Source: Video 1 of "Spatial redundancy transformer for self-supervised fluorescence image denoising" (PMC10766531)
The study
The authors develop SRDTrans, a self-supervised method for removing noise from fluorescence movies, and test it on simulated and real microscopy data.

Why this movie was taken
It compares methods that combine different training-sampling schemes and networks on slowly sampled data. The data are not a recording of an animal: they are two-photon calcium imaging of neural tissue simulated with NAOMi, with mixed Poisson-Gaussian noise added. Green shows simulated calcium-dependent fluorescence. After a title card with a small image, five panels show the same field, left to right: raw noisy data; DeepCAD (temporal redundancy + 3D U-Net); spatial redundancy CNN (spatial redundancy + 3D U-Net); SRDTrans (spatial redundancy + 3D transformer); noise-free ground truth (GT, "clean"). Two boxed regions are magnified below each panel. Sampling is 0.3 Hz, about 3.3 s per frame; a clock in seconds is printed. Simulated images are 490 × 490 pixels at 1.02 µm per pixel. Scale bars 50 µm (full field) and 20 µm (magnified).

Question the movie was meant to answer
At this low sampling rate, how does each method's output compare with the ground truth in structure and in brightness changes over time?

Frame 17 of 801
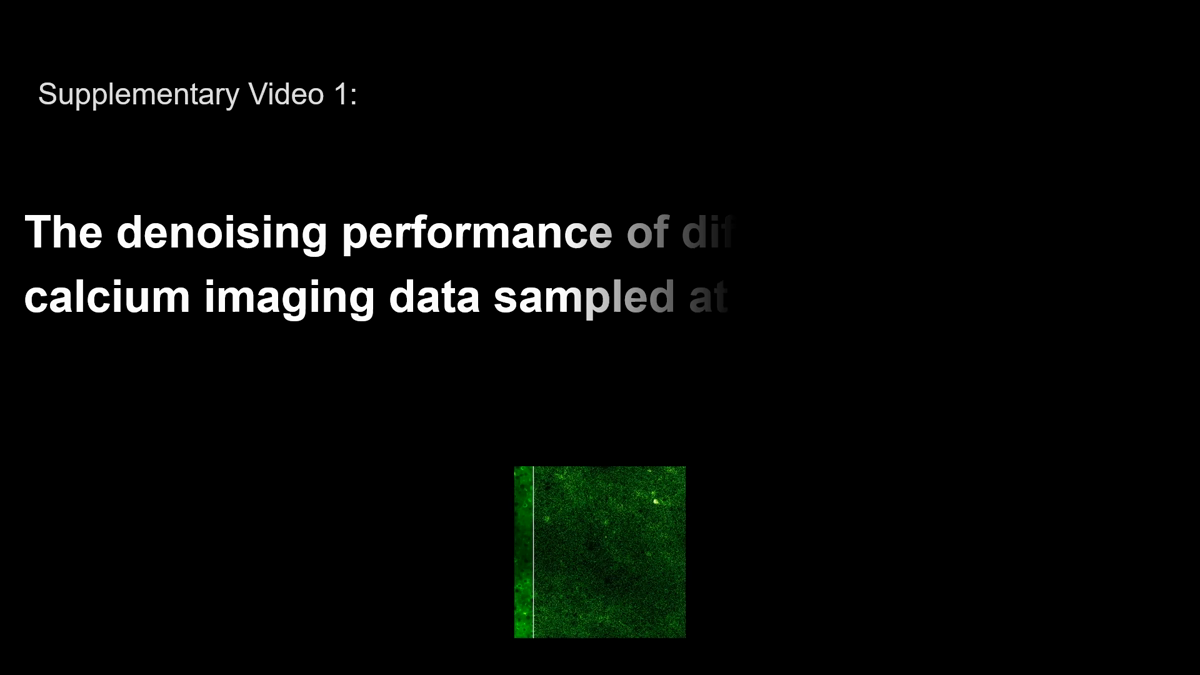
The system is a patch of brain tissue modelled in NAOMi rather than recorded from an animal: neuronal cell bodies sit in a mesh of dendrites and axons (neuropil), and all carry a simulated calcium-dependent fluorophore. In real neurons, spikes open voltage-gated calcium channels, calcium floods in within milliseconds, and the indicator brightens, then fades over roughly a second or less to several seconds as calcium is pumped out and unbinds. Fluorescence therefore reports recent firing indirectly, smoothed by indicator kinetics.

Sampling every 3.3 s is slow against that decay, so a neuron can fire and largely recover between frames. Neighbouring frames then no longer show the same calcium state, which undermines denoising that borrows from adjacent time points; neighbouring pixels within one frame still sample the same soma or process. The comparison will test which approach preserves both cell structure and transients.

For now only the title card's small preview shows tissue. Most of it is grainy, with a few compact bright spots, probably active or strongly labelled somata, above a dim, uneven background consistent with neuropil. The narrow strip beyond the dividing line looks smoother, probably a denoised version. One still image cannot separate ongoing firing from high resting fluorescence, so activity remains unknown.

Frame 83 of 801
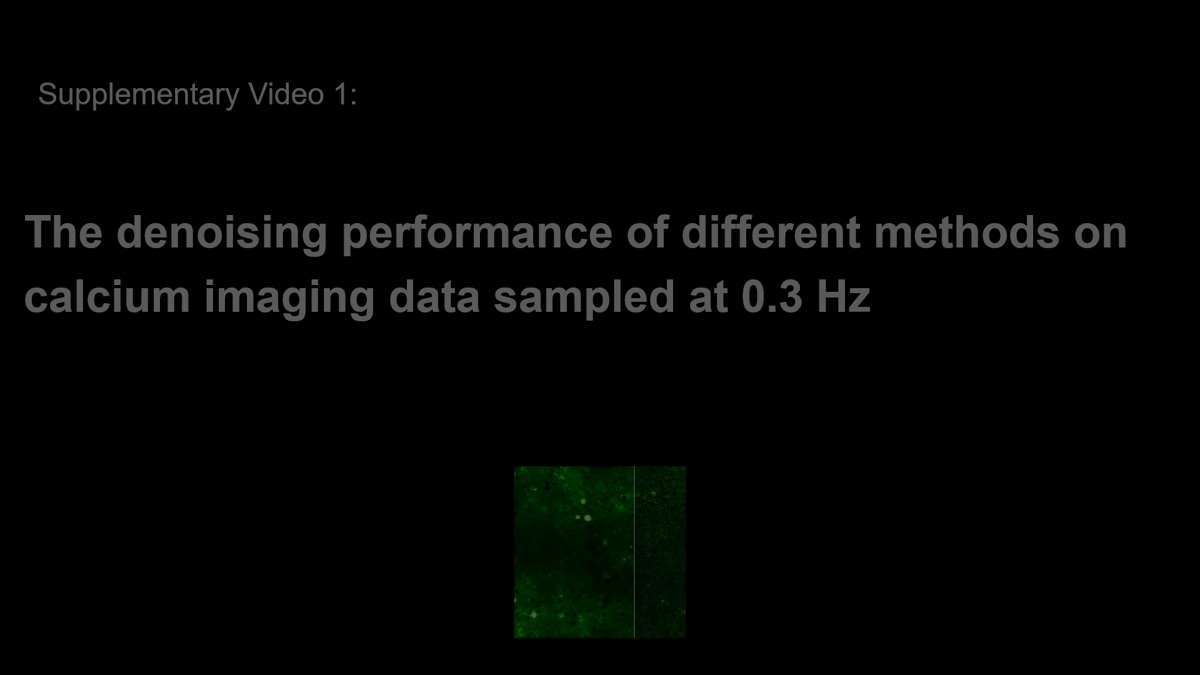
Individual neurons in the simulated tissue are now switching between bright and dim, settling what the first still could not: much of the somatic signal is transient, not fixed labelling. The bright pair near the upper edge fades while still on the grainy side, and other somata take over. By the current frame a cluster of three stands out within the smoother region, so unveiling the processed image cannot explain their appearance. The three do not share one history: the largest also flared shortly before, went dim, and is now bright again, while one neighbour was already bright in that gap, so the largest probably took in calcium twice. Different cells lighting up at different moments fits sparse firing, with brief simulated calcium rises; the card shows no clock, so their duration is unknown.

The surrounding neuropil keeps the same pattern, brighter above and below a dim middle band, perhaps shadowed by modelled blood vessels. Small dark holes in it are probably weakly fluorescent somata, nuclei or vessel cross-sections. The final overall dimming is the title fading out, not a drop in calcium.

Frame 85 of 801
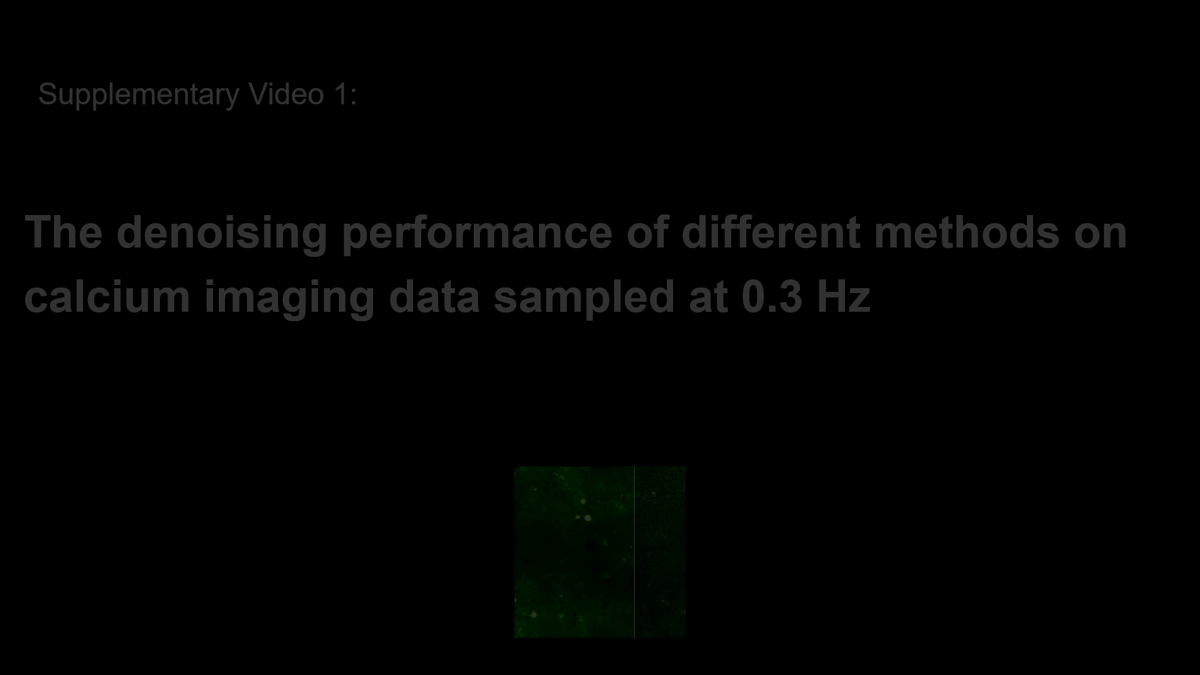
The simulated neurons are held at one moment here: even the random grain of the raw strip is unchanged, so the same sample is still on display and no firing or clearance could appear. The same three bright somata keep their positions and relative brightness while cells, neuropil and title text all dim together, so the loss of signal is the title fading out rather than calcium clearance, which would differ from cell to cell. Whether the trio's calcium is at its peak or already falling cannot be read from a single sample.

The denoised side does show some cell anatomy: a few dimmer somata appear as rings around dark centres, as expected for an indicator that fills the cytoplasm but stays out of the nucleus. The bright trio look filled instead, perhaps because strong signal hides the nucleus or the optical plane misses it. In the grainy strip across the divider such rings cannot be made out, and only a brighter soma stands out.

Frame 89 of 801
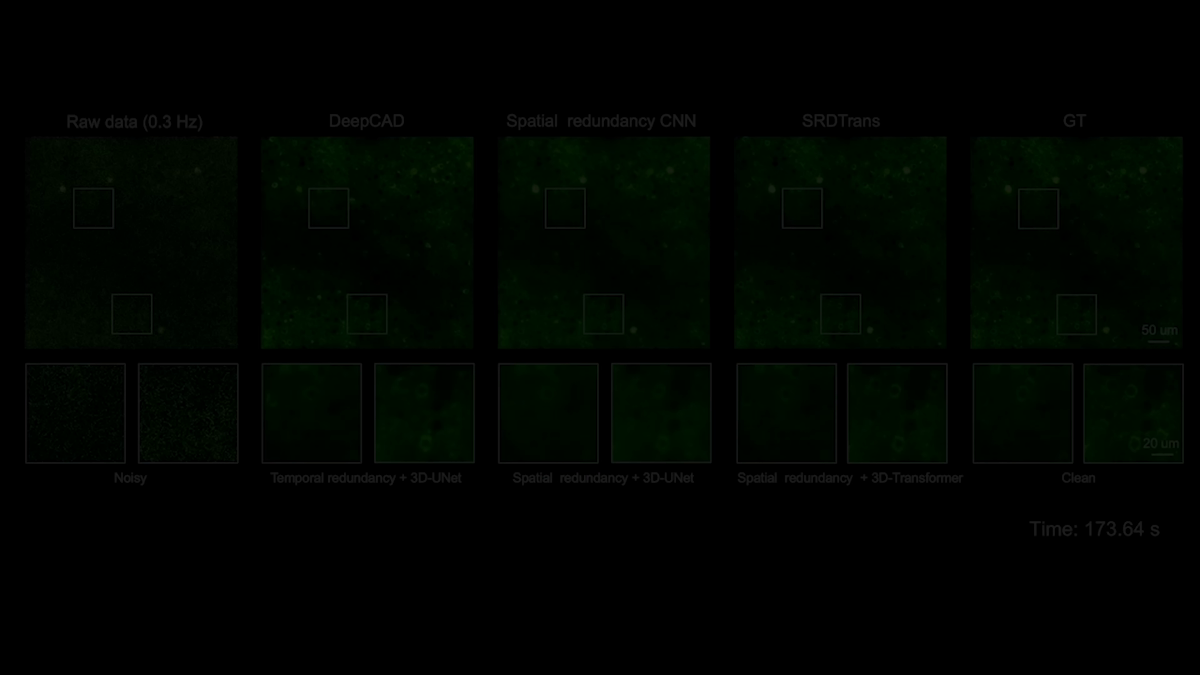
The simulated tissue is held at a single moment, 173.64 s, so no firing can be followed yet; its brightening is the comparison screen fading in. A few somata shine well above the neuropil in the ground truth, including one beside the lower boxed region, consistent with recent firing.

That soma is already discernible in the raw data, and both spatial-redundancy outputs keep it, but DeepCAD shows no comparable bright cell there. Temporal training may have treated a calcium rise absent from neighbouring frames as noise; later time points must confirm this.

In the magnified regions, neurons appear as rings roughly 10-15 µm across, the cytoplasm fluorescing around a dark nucleus. Raw noise hides them, while all three methods recover at least some. DeepCAD makes a lower ring look brighter than the CNN does, so good anatomy need not mean correct calcium level. Compression in these dim frames limits judgement of finer neuropil.

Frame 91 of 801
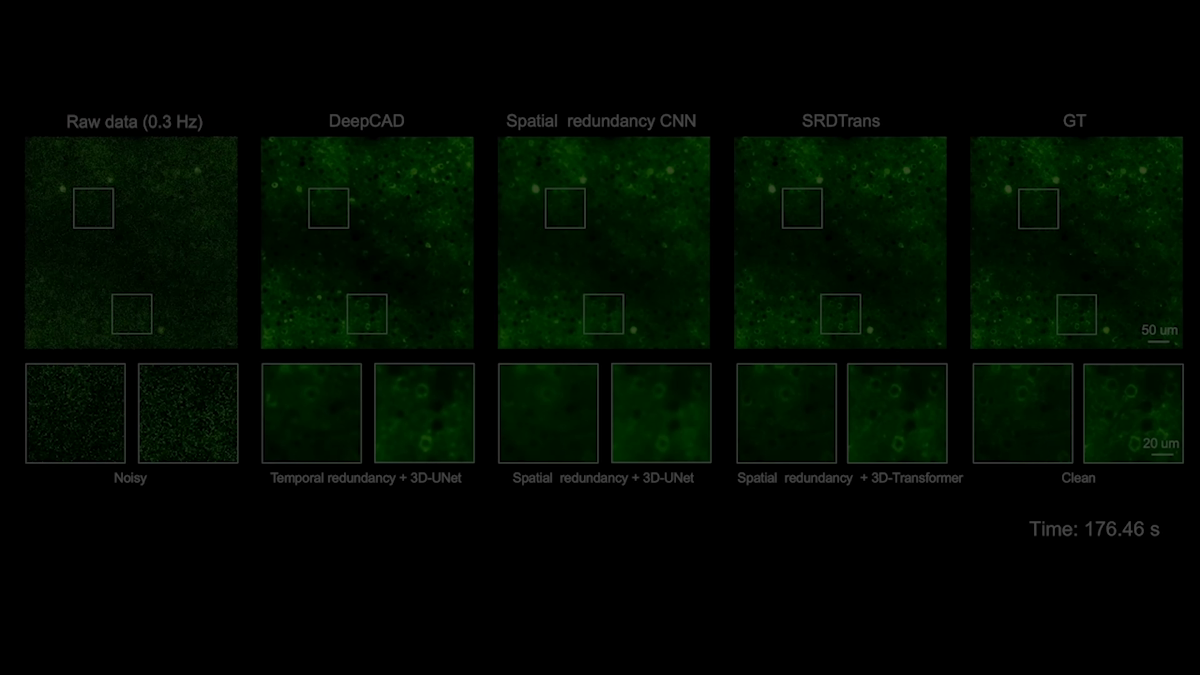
The simulated neurons are still at the previous calcium state: although the clock moves from 173.64 to 176.46 s, the random grain in the raw data is unchanged, so this is the same sample shown again. The soma beside the lower boxed region and the pair flanking the upper one therefore stand out in the ground truth as before, without telling us whether their calcium lasts. The general brightening is the fade-in, shared by cells and neuropil.

Slow indicator decay, repeated firing and high resting fluorescence all remain possible for these cells. DeepCAD still lacks a comparable soma beside the lower box, although both spatial-redundancy outputs keep it. Because no new sample has arrived, this neither supports nor weakens the suggestion that DeepCAD treats a rise missing from neighbouring frames as noise.

Two cytoplasmic rings in the lower region keep their places, with the lower one again brighter in DeepCAD than in the CNN; being the same sample, this is not an independent confirmation.

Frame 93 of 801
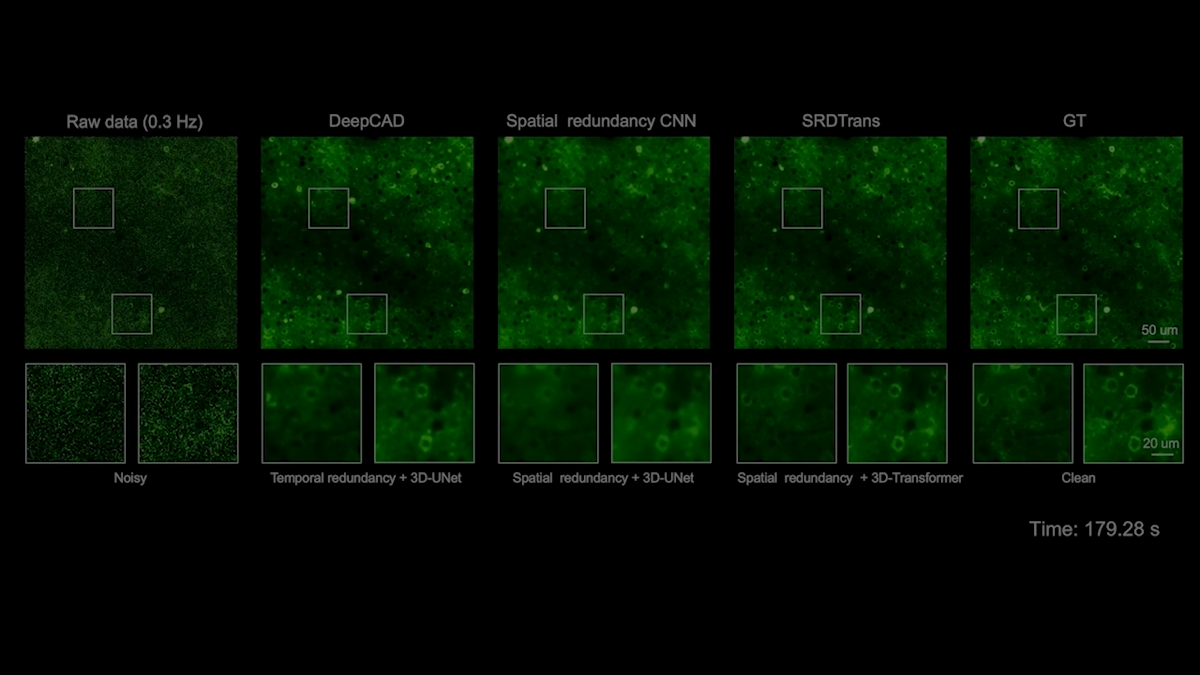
A different set of simulated neurons is now active. By 179.28 s, the soma beside the lower boxed region and the pair flanking the upper one have fallen back toward the neuropil, even though the fade-in is brightening everything else. Another soma, roughly 45 µm from the first and also beside the lower box, now stands out in the raw data, both spatial-redundancy outputs and ground truth, and one near the top edge also lights up. Such turnover from one sample to the next fits brief firing followed by calcium clearance, and rules out high resting fluorescence for the cells that dimmed.

DeepCAD shows neither the losses nor the new soma beside the lower box; its bright cells stay largely the same. This supports the idea that temporal training suppresses calcium rises that neighbouring samples do not share, probably giving something close to a time-averaged picture.

The cytoplasmic rings in the lower region keep their positions. A diffuse bright patch also appears among them in the ground truth, beyond the dark holes, probably neurites of an active cell.

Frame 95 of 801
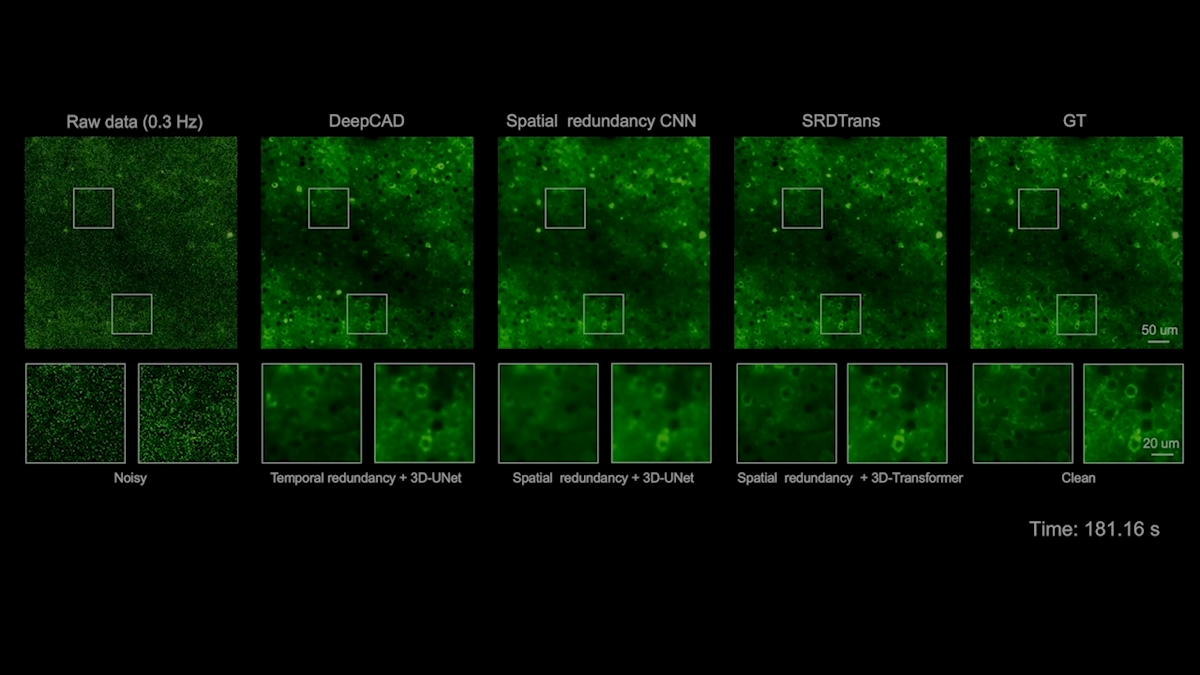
The set of active neurons turns over again. In the ground truth, the soma beside the lower boxed region and the one near the top edge have faded into neuropil despite the ongoing fade-in, while a soma at the right edge of the field and several around the upper box now stand out. These rises and losses fit brief calcium transients in separate cells. The raw data and both spatial-redundancy outputs show the right-edge cell; DeepCAD still shows its largely unchanged set, further supporting time-averaging.

In the magnified lower region, the lower cytoplasmic ring now outshines its upper neighbour, a reversal that a shared fade-in cannot produce. A small body touching it brightens too, perhaps its dendrite. SRDTrans keeps the ring and dark nucleus distinct, whereas the CNN captures the rise but blurs them.

A new sample is on display although the clock advanced only 1.88 s, less than the stated 3.3 s interval, so the printed clock does not step with the samples and cannot time the decay.

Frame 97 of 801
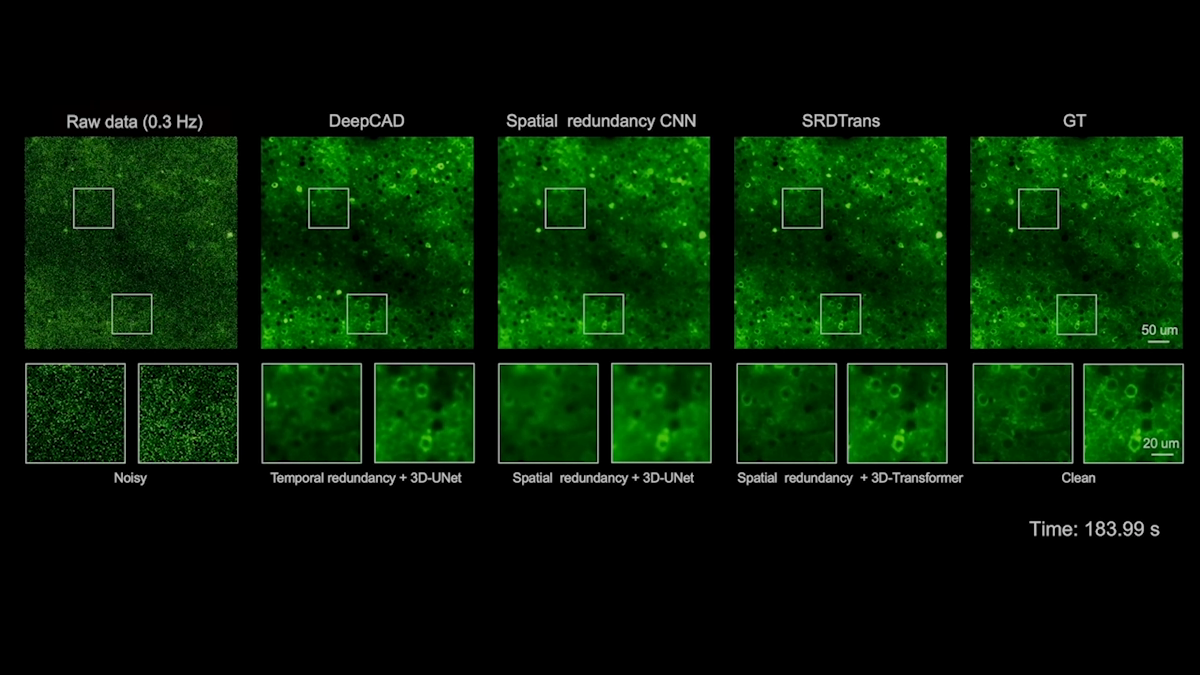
The simulated neurons cannot show firing or clearance between 181.16 and 183.99 s, because the random grain of the raw data is the same at both times: one sample is simply shown longer. The right-edge soma and those around the upper box therefore still stand out in the raw data or ground truth, and the lower region's brighter ring and attached small body keep their lead over the upper ring. Neuropil and labels brighten along with the cells, so the overall rise is still the fade-in rather than calcium entry. Nothing here measures how long these calcium signals last.

With the calcium state fixed, anatomy is easier to compare. In the upper region, a small cytoplasmic ring near the left edge is visible in the ground truth and SRDTrans, but nearly dissolves into neuropil in the CNN. DeepCAD keeps sharp rings in the lower region, probably because stable anatomy survives time-averaging even where brief calcium changes do not.

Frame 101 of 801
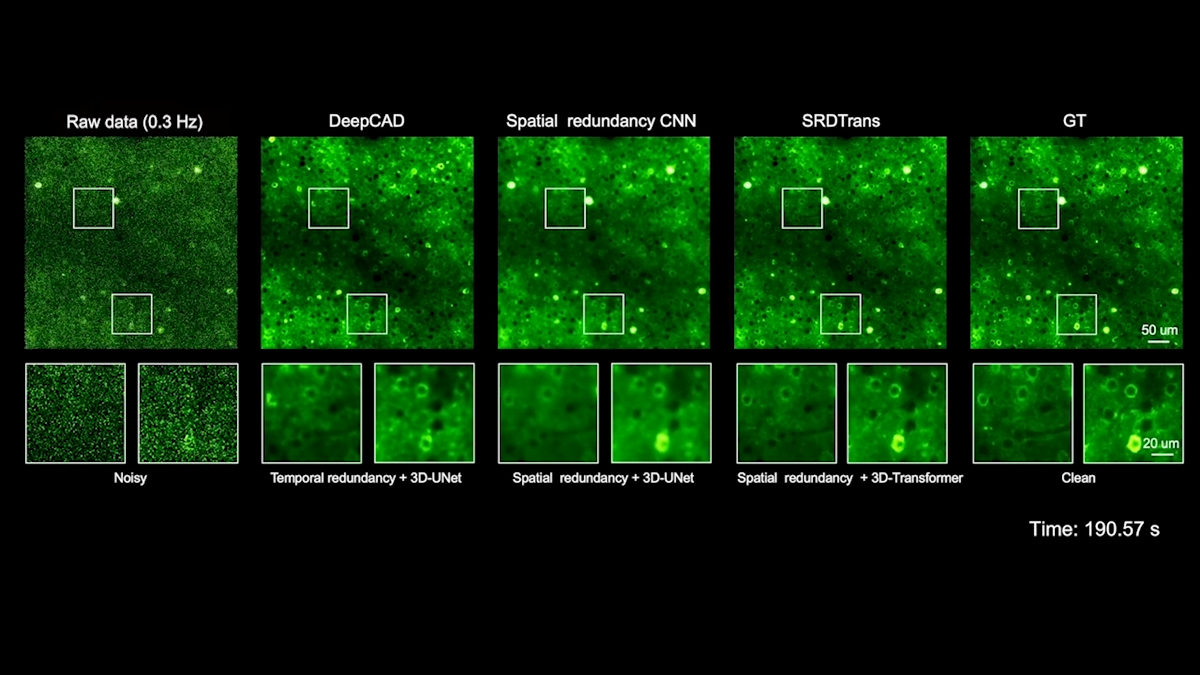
The simulated neurons go through two rounds of turnover. By 186.81 s the right-edge soma and those around the upper box have fallen toward neuropil, and the lower ring in the magnified lower region has dimmed, while a soma beside the lower box brightens. By 190.57 s a larger group is strongly active, including a soma touching the upper box, others toward the upper corners and one below and beside the lower box. The lower ring rises again, well above its steady neighbour, so this is probably a second, larger calcium event, perhaps a burst of spikes, rather than leftover signal. Nearly four seconds separate these times, so shared activation need not mean synchronous firing.

The raw data show the strongest of these somata, and both spatial-redundancy outputs recover them; DeepCAD does not. Its lower ring looks too bright when the true cell is quiet and too dim when it is active, as time-averaging predicts. SRDTrans also keeps that ring's dark centre, which the CNN nearly fills.

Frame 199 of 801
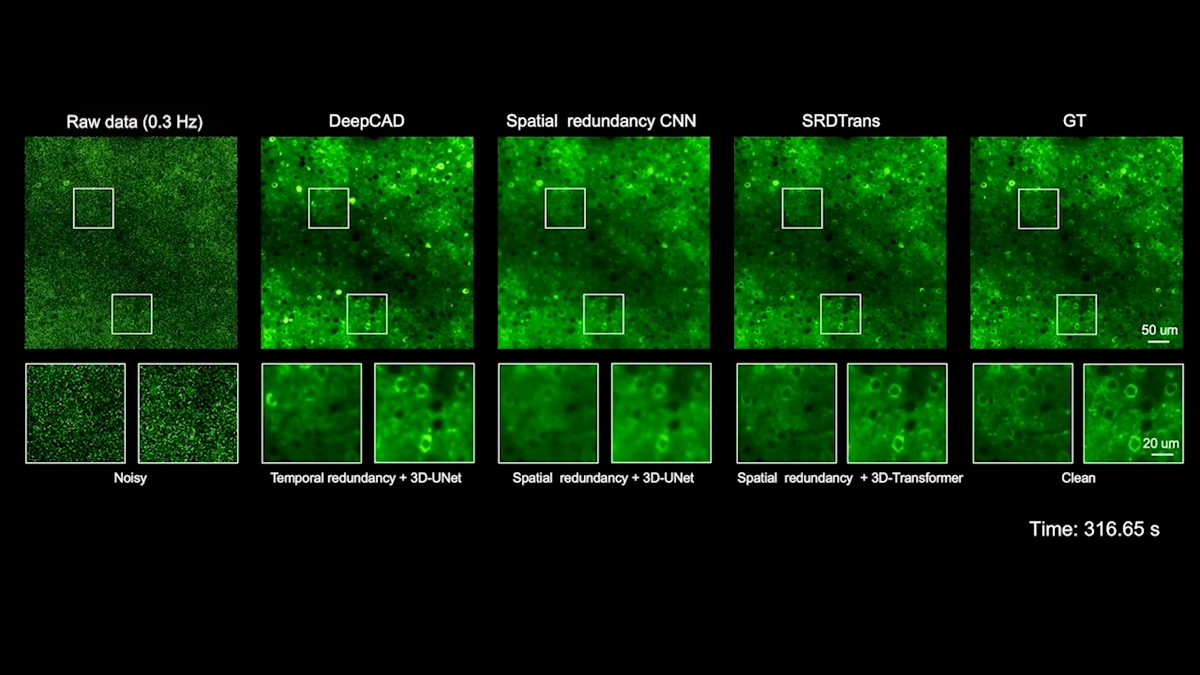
The neurons cycle repeatedly between large active groups and near-silence, each cell with its own timing. In the ground truth, the large group active at 190.57 s has mostly faded by 211.27 s. At 231.03 s two somata in the upper region shine, then fall back by 251.73 s, and one brightens again at 272.43 s, so the same cell probably fired anew. Many somata are active together at 262.08 s and again at 297.84 s, among the busiest moments of this stretch. The soma touching the upper box is bright at 272.43 s, quiet at 274.31 and 292.19 s, bright again at 295.01 s and dim by 316.65 s, so calcium entered it in separate, brief events.

Both spatial-redundancy outputs follow the upper pair's rise and fall; DeepCAD misses its surge. Conversely, DeepCAD now shows the box-touching soma bright when the true cell is quiet, but did not at 211.27 s. This refines my "largely unchanged" description: DeepCAD's signal does change, probably as a moving average that smears calcium events across neighbouring samples. In the present quiet state, SRDTrans still resolves resting cytoplasmic rings that the CNN blurs.

